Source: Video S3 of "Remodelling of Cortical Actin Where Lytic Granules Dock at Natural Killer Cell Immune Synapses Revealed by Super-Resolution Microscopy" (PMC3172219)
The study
The authors image contacts (immune synapses) between human Natural Killer (NK) cells and target cells, asking how receptors, the cytoskeleton and lytic granules are arranged there. For live imaging, optical tweezers turn the cell pair so that the contact lies in the confocal imaging plane and is seen face-on.

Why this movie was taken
It follows one live conjugate between an NKL cell (human NK line) expressing the activating receptor NKG2D tagged with GFP (green) and a Daudi B cell expressing MICA, a ligand of NKG2D. The NKL cells were loaded with Lysotracker Red (red), which marks acidic vesicles, including lytic granules but not only these. The grey background is probably transmitted light (not stated). Single panel; a later period of the same conjugate as Video S2, which shows the early contact. The printed clock restarts at 0 and runs to 1 min 26 s over 20 frames, about 4.5 s apart on average, although the caption says 1 frame per second. Scale arrows 4 µm.

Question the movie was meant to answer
At this later stage of contact, how are NKG2D and the Lysotracker-marked vesicles distributed relative to each other, and does this change over time?

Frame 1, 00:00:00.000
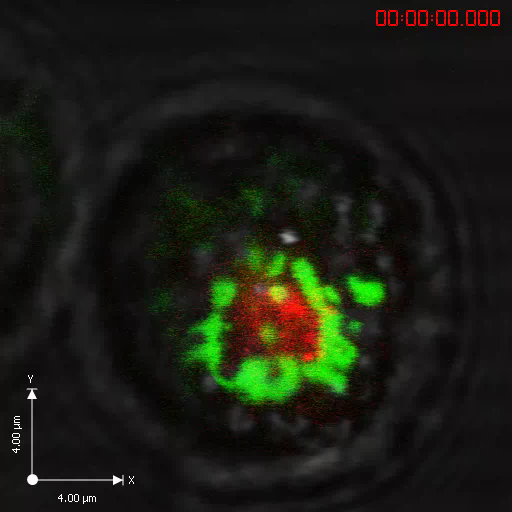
The NKL cell has already organised its contact with the Daudi cell into two zones: NKG2D forms a ring of dense clusters, and acidic vesicles fill the space inside it. NKG2D is an activating receptor that signals through its partner DAP10 when it binds MICA on the target (PMC5578067). In NK cells generally, activating signals remodel cortical actin and bring the microtubule-organising centre to the synapse, which delivers lytic granules there (PMC3172191). Granules that fuse release perforin and granzymes onto the target. Actin, microtubules and secretion are all unlabelled here, so this movie tests only how receptor and vesicles are arranged and whether that lasts.

Seen face-on, the NKG2D ring is about 7 µm across, thick along one flank and the base but broken into separate clusters on the side facing the middle of the cell. Lysotracker signal occupies a core roughly 4 µm wide, strongest against the thick flank, where the two signals partly overlap. Two small NKG2D spots lie within the core. Lysotracker at the upper one is only slightly above its surroundings, and at the central one no higher, so they are more likely surface microclusters with vesicles beneath than receptor inside acidic vesicles. One cluster sits outside the ring. The vesicles therefore appear polarised to the synapse, but Lysotracker alone cannot show that they are lytic granules or that any have fused.

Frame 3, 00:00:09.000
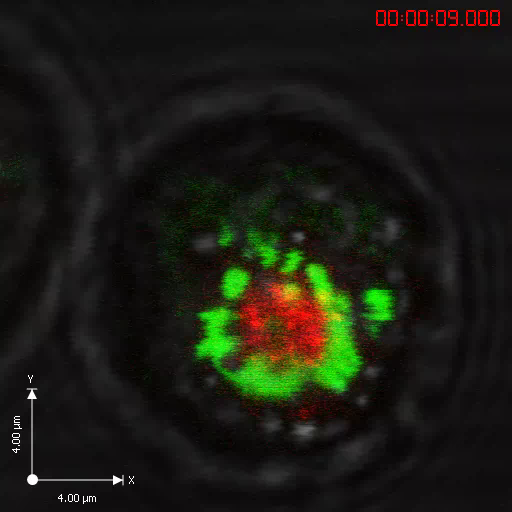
The synapse keeps its two zones over these 9 s, while the acidic vesicles inside rearrange more than the receptor around them. NKG2D clusters hold their order around the ring, probably because MICA binding on the Daudi cell and the underlying cortex restrain them. Lysotracker signal is almost unchanged at 4 s, but by 9 s it is more even and also bright on the flank where it had been weak. This fits vesicles shuffling locally or coming up into the contact plane.

Of the two NKG2D spots in the core, the upper one persists within Lysotracker signal, while the central one has faded to a diffuse trace. It could have left the plane in a vesicle or dispersed in the membrane. The small gap in the basal NKG2D band has also blurred, and clusters on the broken side look crisper. The cell's unlabelled granules and outline shifted too, so a slight tilt or focus change could account for much of this. Nothing here shows fusion.

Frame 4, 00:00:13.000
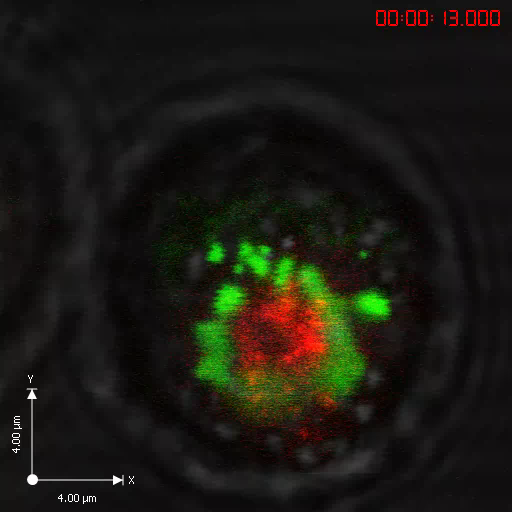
The contact appears to be tilting in the optical trap, so the plane now cuts the synapse unevenly, but the two zones remain. NKG2D clusters on the broken side stay bright and become crisper, while the basal band and both flanks dim and blur together. Receptor loss by endocytosis is unlikely to dim so much of the ring in 4 s. More probably the plane has slipped off the synaptic membrane at the base and flanks into the NKL cytoplasm just beneath it. The vesicles support this: Lysotracker signal strengthens and spreads, covering about 15 µm² instead of 12, with small spots appearing within and just beyond the basal band. That overlap therefore need not mean vesicles are entering the receptor zone; it suggests vesicles lying beneath the receptor-bearing membrane.

In the core, acidic vesicles are again concentrated against the thick flank, leaving a dimmer centre, so the more even spread at 9 s was brief. The upper NKG2D spot can no longer be distinguished, probably because it too lies in the membrane that has left the plane. Most of the ring shifts about 0.5 µm toward the base along with nearby unlabelled granules, which suggests whole-cell movement rather than receptor transport.

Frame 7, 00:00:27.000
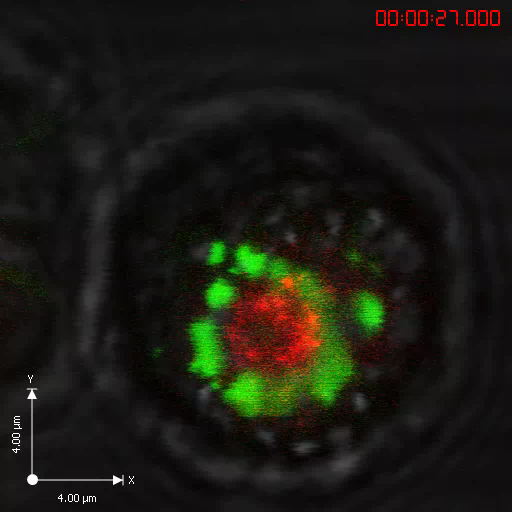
The synapse tilts back at its base, and NKG2D returns there, which supports the earlier view that the receptor had left the plane rather than been internalised. The basal band and the flank opposite the thick one brighten gradually over 14 s, and the small Lysotracker spots within the band fade as they do. Meanwhile the upper thick flank and the adjoining clusters dim and blur, and an acidic spot now overlaps receptor there. Overlap thus tends to appear where the ring looks out of focus, probably because the plane cuts the cytoplasm beneath the membrane. The other clusters, including the one outside the ring, keep their places to within about 0.4 µm, as expected if they are held by MICA or the cortex.

Acidic vesicles still fill the core, brightest toward the thick flank. Their dim centre has persisted since 13 s but was absent at 9 s, so it accompanies the deeper, blurred view of the ring. It may be real organisation below the membrane, perhaps vesicles gathered around an unlabelled structure such as the microtubule-organising centre, though tilt could contribute.

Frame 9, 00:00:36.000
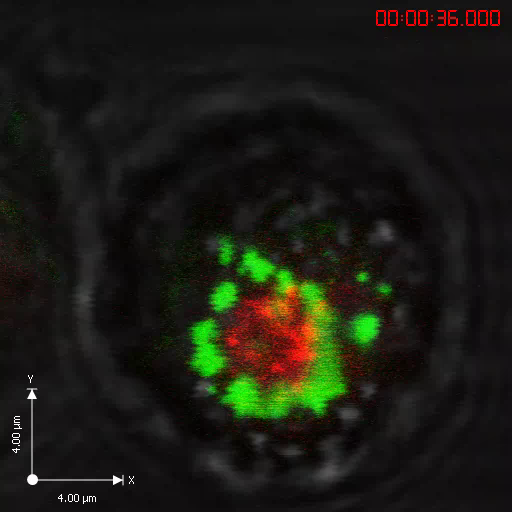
The synapse comes back into a more even plane and its two zones are intact, so the earlier dimming of the ring was mostly tilt. NKG2D brightens along the base and then the thick flank, whose blurred upper part resolves into separate clusters. The outlying cluster moves about 0.8 µm, and nearby unlabelled granules shift the same way while the opposite flank barely moves. This fits a slight turn of the contact in the trap better than receptor transport. Two small NKG2D spots beyond the ring also sharpen, probably microclusters coming into focus.

Acidic vesicles still crowd toward the thick flank, but the core is patchier, and its dim centre is less regular than a fixed hollow would be. By 36 s, NKG2D signal reappears in the upper core, overlapping Lysotracker. It could be receptor in acidic vesicles, or surface receptor lying over them. Because the neighbouring ring is now sharp, my earlier link between overlap and poor focus does not explain every case.

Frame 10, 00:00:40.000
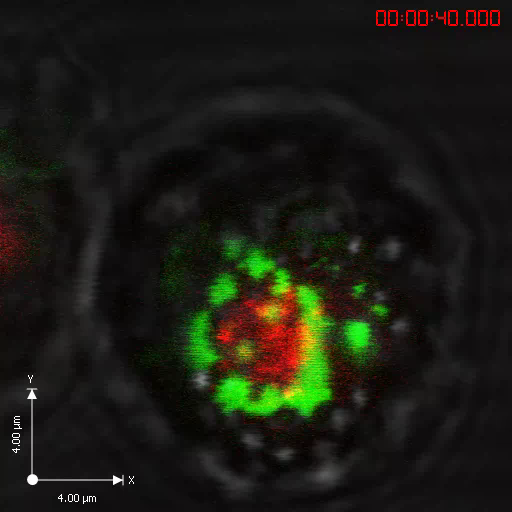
The NKL contact turns slightly in the trap, by about 5°, continuing the turn seen up to 36 s: the base of the NKG2D ring moves away from the thick flank, the outlying cluster moves toward the base, and unlabelled granules follow the same rotation. The synapse also comes into better focus. Two NKG2D spots are again distinct inside the vesicle-filled core: the upper one sharpens from the diffuse signal at 36 s, and a second appears nearer the opposite flank, where there was only a faint trace. The small gap in the basal band also reopens. Both features were present at the start, so the same structures may have drifted out of the plane and back, although new ones cannot be excluded. The two spots differ in their surroundings. Lysotracker at the second spot is nearly twice its immediate surroundings, as expected for receptor in, or directly over, an acidic vesicle; the upper spot lies in a bright vesicle field without a clear peak of its own.

The thick flank narrows and sharpens, while clusters on the opposite flank blur into one band and the outermost broken-side cluster dims. This uneven change fits tilt better than receptor recruitment. Acidic vesicles remain inside the NKG2D ring, densest along the thick flank, but the dim centre is partly filled, further weakening the idea of a fixed hollow.

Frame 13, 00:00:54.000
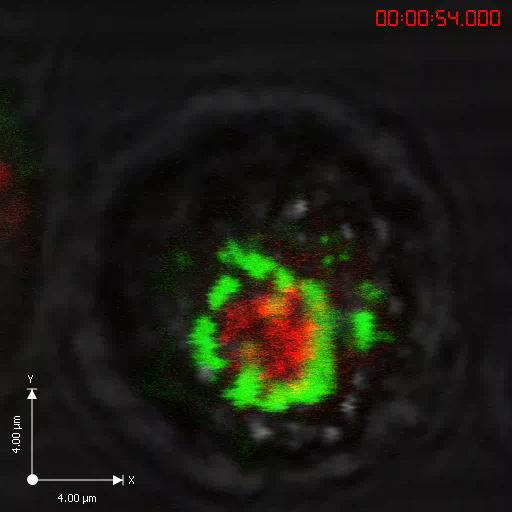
The synapse holds its two-zone pattern for another 14 s, and both NKG2D spots in the core stay near the same places through that time, though they grow fainter and less distinct. They are therefore better read as discrete, fairly immobile structures than as passing fluctuations. The lower spot lies in a relatively vesicle-poor part of the core, yet a small Lysotracker peak stays with it throughout, about one and a half times its surroundings. That slightly favours receptor in an acidic compartment, although a surface microcluster above a vesicle remains possible. The upper spot has no such peak of its own; the brightest vesicle there lies about 0.4 µm to one side.

In the ring, the outermost broken-side cluster brightens and joins its neighbour, and the basal gap closes, while the thick flank dims and blurs. NKG2D clusters may be merging, but the contact also turns back by about 4° near the start of this interval, and the cell outline and unlabelled granules change, so renewed tilt probably explains much of this.

Acidic vesicles stay enclosed by the receptor, densest near the thick flank, with dim patches changing between them. That suggests local shuffling; neither vesicle dispersal nor fusion is evident.

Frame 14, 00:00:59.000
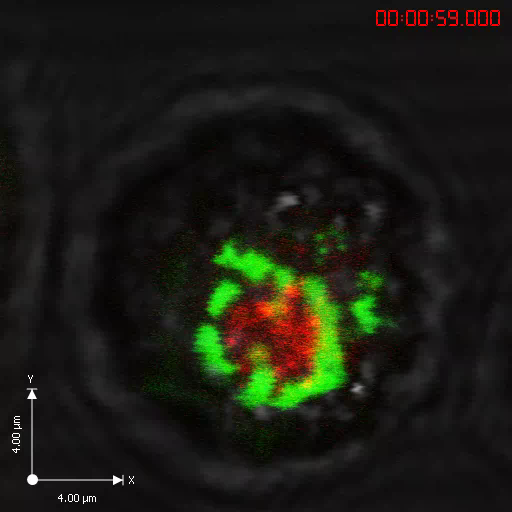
The whole NKL contact turns in the trap over these 5 s, carrying the receptor ring and the vesicles with it as one assembly. NKG2D at the base and the lower core spot move about 0.5 µm toward the thick flank, the outlying cluster moves about 0.6 µm in the direction of the broken side, and the clusters opposite shift slightly toward the base. Unlabelled granules move in the same rotational sense, by roughly 5–10°. NKG2D keeping its order through this turn suggests that the clusters are anchored relative to one another, probably by MICA and the cortex.

The basal gap reopens with Lysotracker signal in it, so its closure at 54 s was not lasting cluster merging. The joined clusters on the broken side do stay together.

Both NKG2D spots remain in the core, and the lower one is more distinct. Lysotracker brightens where the thick flank meets the broken side, perhaps as vesicles shift or enter the plane, but vesicles stay mostly within the ring, with no clear sign of fusion.

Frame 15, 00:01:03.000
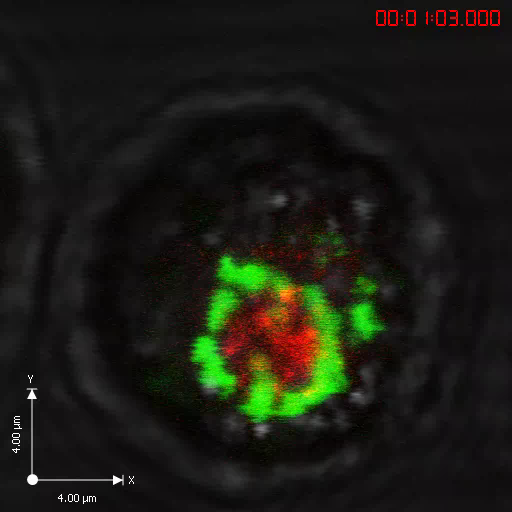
The NKL contact keeps moving as a unit, and the two-zone synapse survives it. NKG2D at the base and along the flank opposite the thick one shifts about 0.5 µm toward the base, while the thick flank and outlying cluster move less. Unlabelled granules above and below the contact shift in differing directions, and the cell outline changes too. This fits a further slight turn combined with drift or tilt in the trap, rather than receptor flow within the membrane. The basal gap persists with Lysotracker signal in it.

Both core spots still carry mixed NKG2D and Lysotracker signal. The lower one now looks more continuous with the basal cluster, so it may be an inward extension of the ring. Its local Lysotracker peak has moved with it, however, so an acidic vesicle probably sits at or just beneath its tip, whether or not the receptor is inside that vesicle.

Acidic vesicles become patchier, with a dim cleft separating a dense group beside the thick flank from a smaller one opposite. They have probably shuffled locally, or the plane cuts them differently; neither dispersal nor fusion is evident.

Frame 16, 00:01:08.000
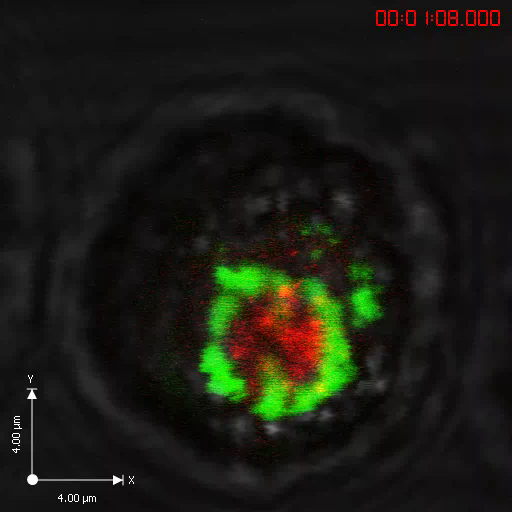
The NKL contact turns again in the trap, in the same sense as at 59 s, and receptor and vesicles again travel as one assembly. The base of the NKG2D ring moves about 0.5 µm toward the thick flank, the outlying cluster about 0.6 µm in the direction of the broken side, and unlabelled granules on either side of the contact follow the same rotation, by about 5–10°. NKG2D clusters keep their order, which again fits anchoring by MICA and the cortex.

The acidic vesicles keep their arrangement too: the dense group by the thick flank, the smaller one opposite, the dim cleft between them and the spot at the broken side all persist. The cleft is therefore more than momentary flicker, although what causes it is unknown.

The lower core spot blurs into the basal cluster, supporting an inward extension of the ring, and the basal gap narrows. The flank opposite the thick one dims slightly, probably from mild tilt. Fusion is not evident.

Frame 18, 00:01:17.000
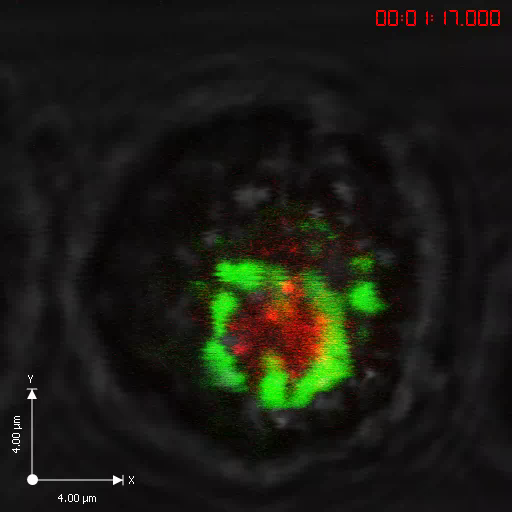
The receptor ring resolves into discrete NKG2D assemblies again, probably because the contact tilts rather than because receptor is recruited. In the first 4 s NKG2D on the outlying cluster and thick flank shifts about 0.4–0.5 µm in the direction of the broken side and the base about half as far, with clusters on the broken side hardly moving. By 77 s NKG2D on the flank opposite the thick one sharpens into a separate cluster, while the upper thick flank blurs. Unlabelled granules also appear just inside the ring, as if the plane now cuts a different level there. Such uneven shifts, with focus changing differently around the ring, fit tilt.

The lower core spot is now the tip of a crisp NKG2D finger joined to the basal cluster. This supports an inward extension of the ring. The tip still carries a local Lysotracker peak about one and a half times its surroundings, so surface receptor lying over a vesicle and receptor inside an acidic compartment both remain possible.

Acidic vesicles remain enclosed by the receptor. The dense group beside the thick flank dims by roughly a sixth and the cleft becomes less distinct, while a few small spots stand out. Vesicles leaving the plane or shuffling could explain this, as could bleaching of the dye; secretion cannot be excluded, but no fusion event is visible.

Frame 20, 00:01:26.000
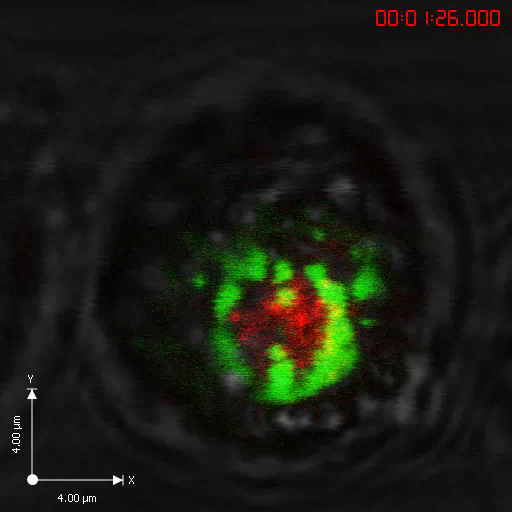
The NKL synapse ends this period as it began, with acidic vesicles enclosed by an NKG2D ring, so the arrangement is stable over 86 s even as its parts shift. The thick flank's blurred upper part sharpens into separate NKG2D clusters by 81 s, then the opposite flank and outlying cluster dim and soften by 86 s. In those last 5 s the ring and the vesicles shift together by about 0.3 µm in the direction of the broken side, while the outline and unlabelled granules barely move. This fits tilt of the contact in the trap.

Lysotracker signal does not recover. Beside the thick flank it keeps falling, and over the whole contact it drops about 18% from 77 s, most of it in the last 5 s, when NKG2D signal falls about 10% as well. A change of plane probably explains much of this, with bleaching of the dye possible; loss of acidity or secretion cannot be excluded, but nothing shows a vesicle fusing. The remaining vesicles are densest in the upper core, and the dim region beside the finger is clear again.

The upper core spot returns crisply, with the brightest vesicle signal nearby lying beside it rather than on it, which favours surface NKG2D. The finger's tip is now a crisp bead. Its Lysotracker signal is weaker in absolute terms but still above its surroundings, so a vesicle probably still lies at or beneath it. Whether any granule fused remains untested.

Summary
NKG2D signals through DAP10 when it binds MICA (PMC5578067). In NK cells generally, activating signals remodel cortical actin, and the microtubule-organising centre delivers lytic granules to the synapse (PMC3172191). In this NKL cell the mature contact is already sorted at 0 s: NKG2D clusters form a ring about 7 µm across, and acidic vesicles fill a core of about 4 µm. That arrangement lasts to 86 s.

NKG2D clusters largely keep their order while parts of the ring blur (13–27 s), recover (36–40 s) and turn, about 5° one way by 40 s and 5–10° the other way at 59 and again at 68 s. Unlabelled granules often move with them, so tilt, drift and rotation in the trap probably explain most of these changes. MICA binding and the cortex probably anchor the clusters. When the ring blurs at 13 s, Lysotracker covers more area, which suggests that vesicles lie beneath the receptor-bearing membrane.

The vesicles rearrange more, and a cleft in the core comes and goes (63–86 s). Total Lysotracker signal falls about 25% from 54 to 86 s while NKG2D signal falls about 10%; plane, bleaching, loss of acidity and secretion cannot be told apart. From about 63 s an NKG2D finger joins the base of the ring to the core, crisp by 77 s. Actin, microtubules and secretion are unlabelled, so their roles here are inferred.

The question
NKG2D lies mainly in a peripheral ring and the Lysotracker-marked vesicles mainly in the core it encloses, with limited overlap at the inner edge and at small core spots. The frames at 0, 27, 54, 63 and 86 s all show this. The arrangement does not change in kind over 86 s; cluster sharpness and vesicle density fluctuate, and Lysotracker ends dimmer.

The movie answers clearly for this conjugate and period, at the level of the two zones. It answers only partly for finer changes, because tilt mimics local gain or loss of signal. One conjugate cannot show generality, whether the vesicles are lytic granules, or whether any fused.

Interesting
1. NKG2D spots recur inside the core. The upper one lies among bright vesicles but has no clear Lysotracker peak of its own (0, 40, 86 s), so it is probably a surface microcluster. The lower one carries a Lysotracker peak about one and a half times its surroundings from 40 s, even as the tip of the finger, but none at 0 s, so its identity with the earlier central spot is uncertain; it could be internalised receptor or surface receptor over a vesicle. Video S2, the earlier period of this conjugate, ends with two NKG2D spots at similar places inside the forming ring, so such spots precede this movie. Confidence is low to moderate. Surface-quenching anti-GFP antibody or fast three-dimensional imaging would separate the two explanations.

2. Acidic vesicles are usually densest beside the thick NKG2D flank, and a dim region or cleft recurs. The dim centre is clearest at 13–36 s, when part of the ring is out of focus, so it may lie deeper than the receptor. In NK-92 cells, granules in the synaptic plane lay on average 2 µm from the microtubule-organising centre (PMC3172191); here vesicles may likewise gather around an off-centre one, or cortical actin may exclude them from part of the core. The bias is fairly certain; its cause is a guess. Labelling tubulin and actin, with perforin or granzyme to identify granules, would test this.

3. One NKG2D cluster stays outside the ring throughout, next to the thick flank. At the end of Video S2 an NKG2D arc near this place touches the thick flank, so the cluster may have separated from the ring; it could also be a separate adhesion site. Its persistence is certain, its origin and meaning are not. Imaging MICA and phosphorylated DAP10 or Vav1 would show whether it engages ligand and signals.

